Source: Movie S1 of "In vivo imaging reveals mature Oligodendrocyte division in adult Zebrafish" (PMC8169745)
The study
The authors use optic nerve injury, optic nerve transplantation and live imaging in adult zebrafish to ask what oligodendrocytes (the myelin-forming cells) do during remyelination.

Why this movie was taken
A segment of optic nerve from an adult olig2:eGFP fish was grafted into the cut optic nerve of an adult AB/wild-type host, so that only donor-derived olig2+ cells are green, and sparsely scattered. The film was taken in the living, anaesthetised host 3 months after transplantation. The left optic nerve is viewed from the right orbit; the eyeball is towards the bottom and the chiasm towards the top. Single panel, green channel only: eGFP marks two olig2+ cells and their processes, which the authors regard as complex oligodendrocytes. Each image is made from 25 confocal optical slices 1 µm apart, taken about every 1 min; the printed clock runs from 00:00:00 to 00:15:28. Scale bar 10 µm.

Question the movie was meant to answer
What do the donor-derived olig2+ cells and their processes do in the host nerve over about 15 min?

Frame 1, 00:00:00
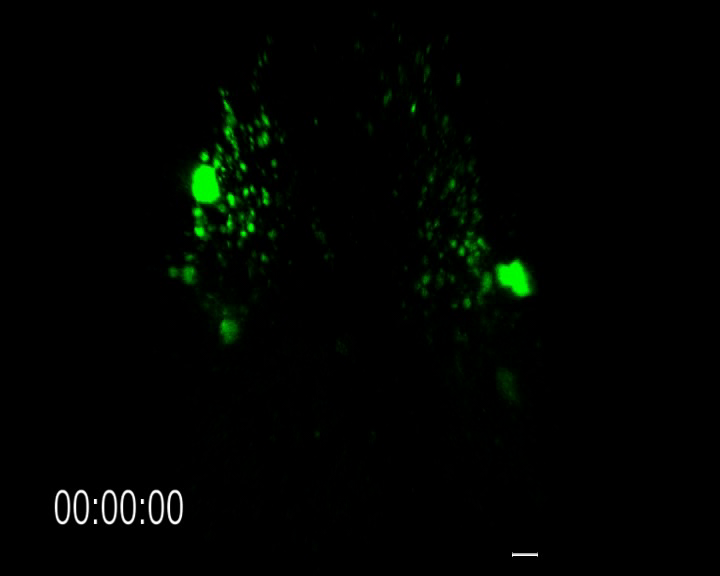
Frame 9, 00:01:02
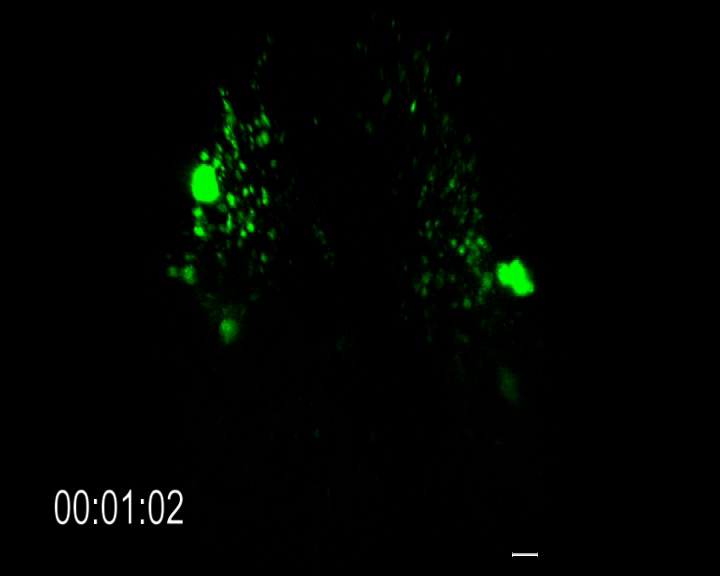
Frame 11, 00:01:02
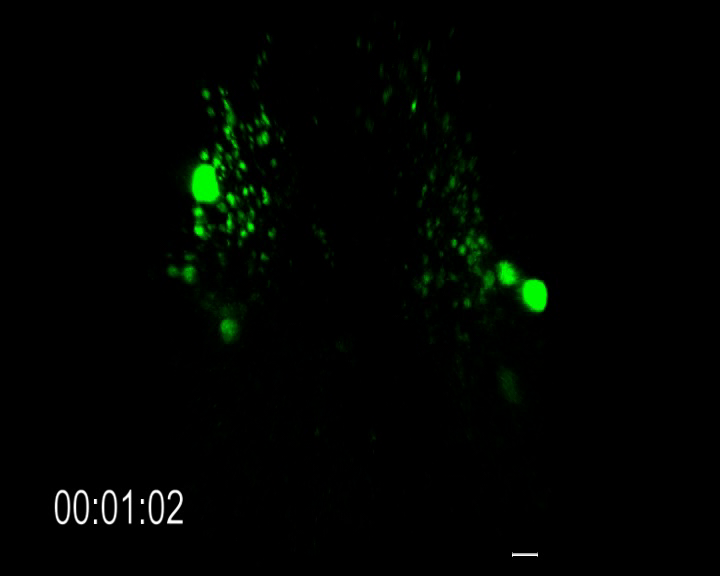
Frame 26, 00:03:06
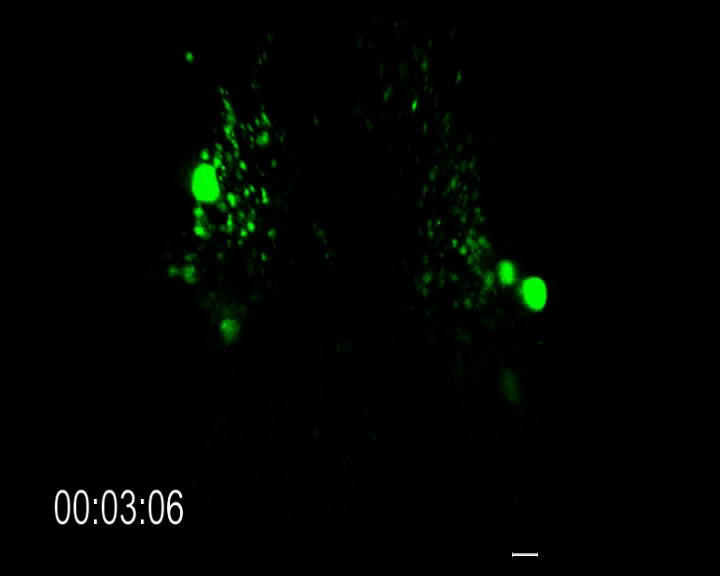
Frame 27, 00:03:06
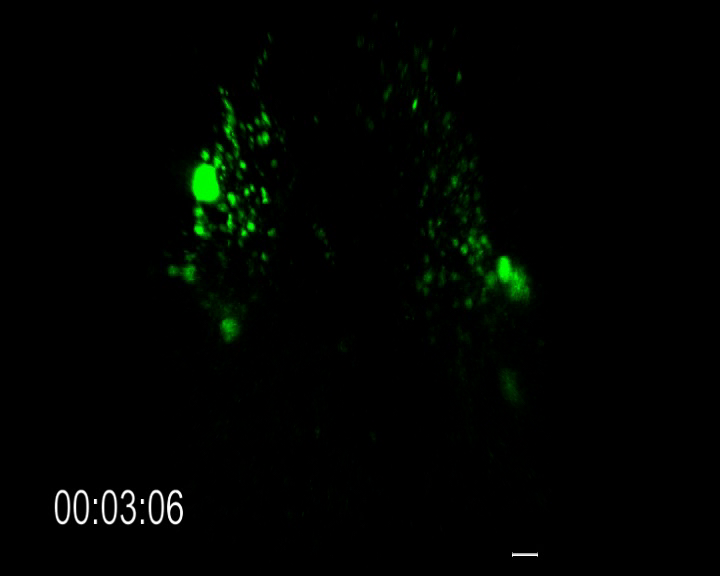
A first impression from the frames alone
Two fast events on opposite sides of the nerve begin in the same stack and end in the same stack. Seen: the two small spots chiasm-ward of the first soma and the separated large body opposite both appear at the first new stack (frame 11). The distant spot and the large body are both gone at frame 27. The notes treat these events separately. Their shared start and end suggest a common transient, such as a twitch, eye movement or blood-flow change that briefly displaced loosely attached outer material while axon-bound processes stayed put. Inference: both events lie on the outer faces of the nerve, so the mobile material may be at the nerve surface or sheath and not among the axons. With stacks a minute apart, coincidence remains possible.

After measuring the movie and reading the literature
Two nearby events share timing, cause unknown
In one film of a living fish optic nerve, a bright body leaving one myelin-forming cell and a small green spot beside another cell appear and vanish in the same one-minute images, but this happened once, most of the tissue around them did not shift, and chance remains the likeliest reason.

What cannot be tested comes first: there is no depth information, no timing within a stack and no record of the fish's movements, so the cause of the shared timing is open. The count is one co-timed pair in one film.

The paper reads a body separating from the right-hand donor cell as a mature oligodendrocyte dividing. The first reader noticed that a small spot beside the left-hand cell comes and goes with it, and proposed a jolt acting on loose outer material.

The timing is real. At frame 11 the separated body and two small spots appear; at frame 19 the two spots are replaced by one farther towards the chiasm; at frame 27 both have left. The two near spots can also be seen in Fig. 3C, so they are not a flaw of the movie file.

The shared cause is neither shown nor excluded. Against it, six of seven tissue patches hardly shift at the start and all seven hardly shift at the end, while a clear shift near the end of the film comes with neither event. The spot travels about 12 um while the body stays still, and nothing goes missing near the left cell. Another, fainter spot advances through four later stacks with no event at a cell body.

For it, the top-right patch does shift at the start, the right-hand processes correlate worst at the end, and a dim cloud remains near the body's original place, which may be a partial return. The later moving spots are fainter, so at matched brightness the only off-cell transient is the one that coincides. Chance would give that about once in fourteen. I put coincidence at 60% and a common transient at 20%.

The outer-face idea is untested. Comparing Fig. 3C with the movie hints at different depths for body and soma, but the hand-placed fit is poor.

One by-product, from this single event: bright area at the right soma is 645 px before the split and 704 after, with two lobes already visible. So most of the bright material was there already. That fits an overlapping second body or a division under way; saturation, and the smooth outline in Fig. 3A-B, leave it undecided.

Movie S2 has one weak, uninspected distant hit that counts neither way, and Movie S3 was only viewed. The paper does not connect the two events in the text I read. Fig. 2 and S1, on the same graft, were not opened.

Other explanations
1. Common physical transient moving loose material only, about 20%. For: shared start and end; live fish with gill perfusion; motion is common in intravital nervous-tissue films; the dim cloud near the body's original place; a 1.61 px top-right shift at 0->1 and a low right-process correlation at 2->3. Against: small shift in six of seven patches at 0->1 and all seven at 2->3; the bright body and the spot do not come back; the middle step is not shared; the animal was paralysed. Depth shifts and jolts within a stack are untested.
2. Shared biological trigger, or host phagocytes carrying donor eGFP, about 7%. For: mobile bright objects. Against: no marker; larval microglia average 1.5-2.7 um/min, below the spot's roughly 12 um/min and the body's roughly 7 um step.
3. Splicing or display artefact, about 5%. For: movie and figure put the split at different clock readings (00:01:02 and 00:02:04), and hand-matched positions in Fig. 3C and the movie do not fit exactly. Against: both objects last two stacks and the near spots are also in Fig. 3C.
About 8% is left unassigned.
The right-hand body itself: the authors say a daughter born within 1 min. In this 1 event, area above 200 is 645 px before and 704 after (161 + 543), and two lobes are visible in stack 0. A body already there and overlapping the soma fits; so does a division already under way. Saturation, and the smooth single outline in Fig. 3A-B, keep this undecided.

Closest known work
Nearest: PMC8169745 (opened), the source; reports the right-hand event as division and shows, without comment, the left spots. Left as new: only the note that the two share start and end, once.
PMC3543396 (opened, passages): motion artefacts in intravital imaging of brain, spinal cord and sciatic nerve; same general class of disturbance, but frames there are shifted, distorted or out of focus as a whole.
PMC4553390 (opened, passages): larval zebrafish spinal microglia at 1.5-2.7 um/min; mobile cells, but another tissue, age and speed.
PMC6037484 (search result, not opened): correction of physiological motion.
Five searches returned no report of paired transients across a nerve; none used exactly those words, so this is weak.

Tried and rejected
Whole-field xy twitch: not supported by patch registration, which does detect the shift at 14->15; depth shift untested. Frame 1 as a separate stack: frame 1 correlates 0.987 with frame 2, same body shape, so treated as compression, although Fig. 3 has two undivided panels where the movie has one undivided stack, and this is unexplained. Spots as displaced stack-0 landmarks: none missing. Spots as movie-only encoding noise: present in Fig. 3C. Figure-to-movie parallax as proof of surface position: too imprecise.

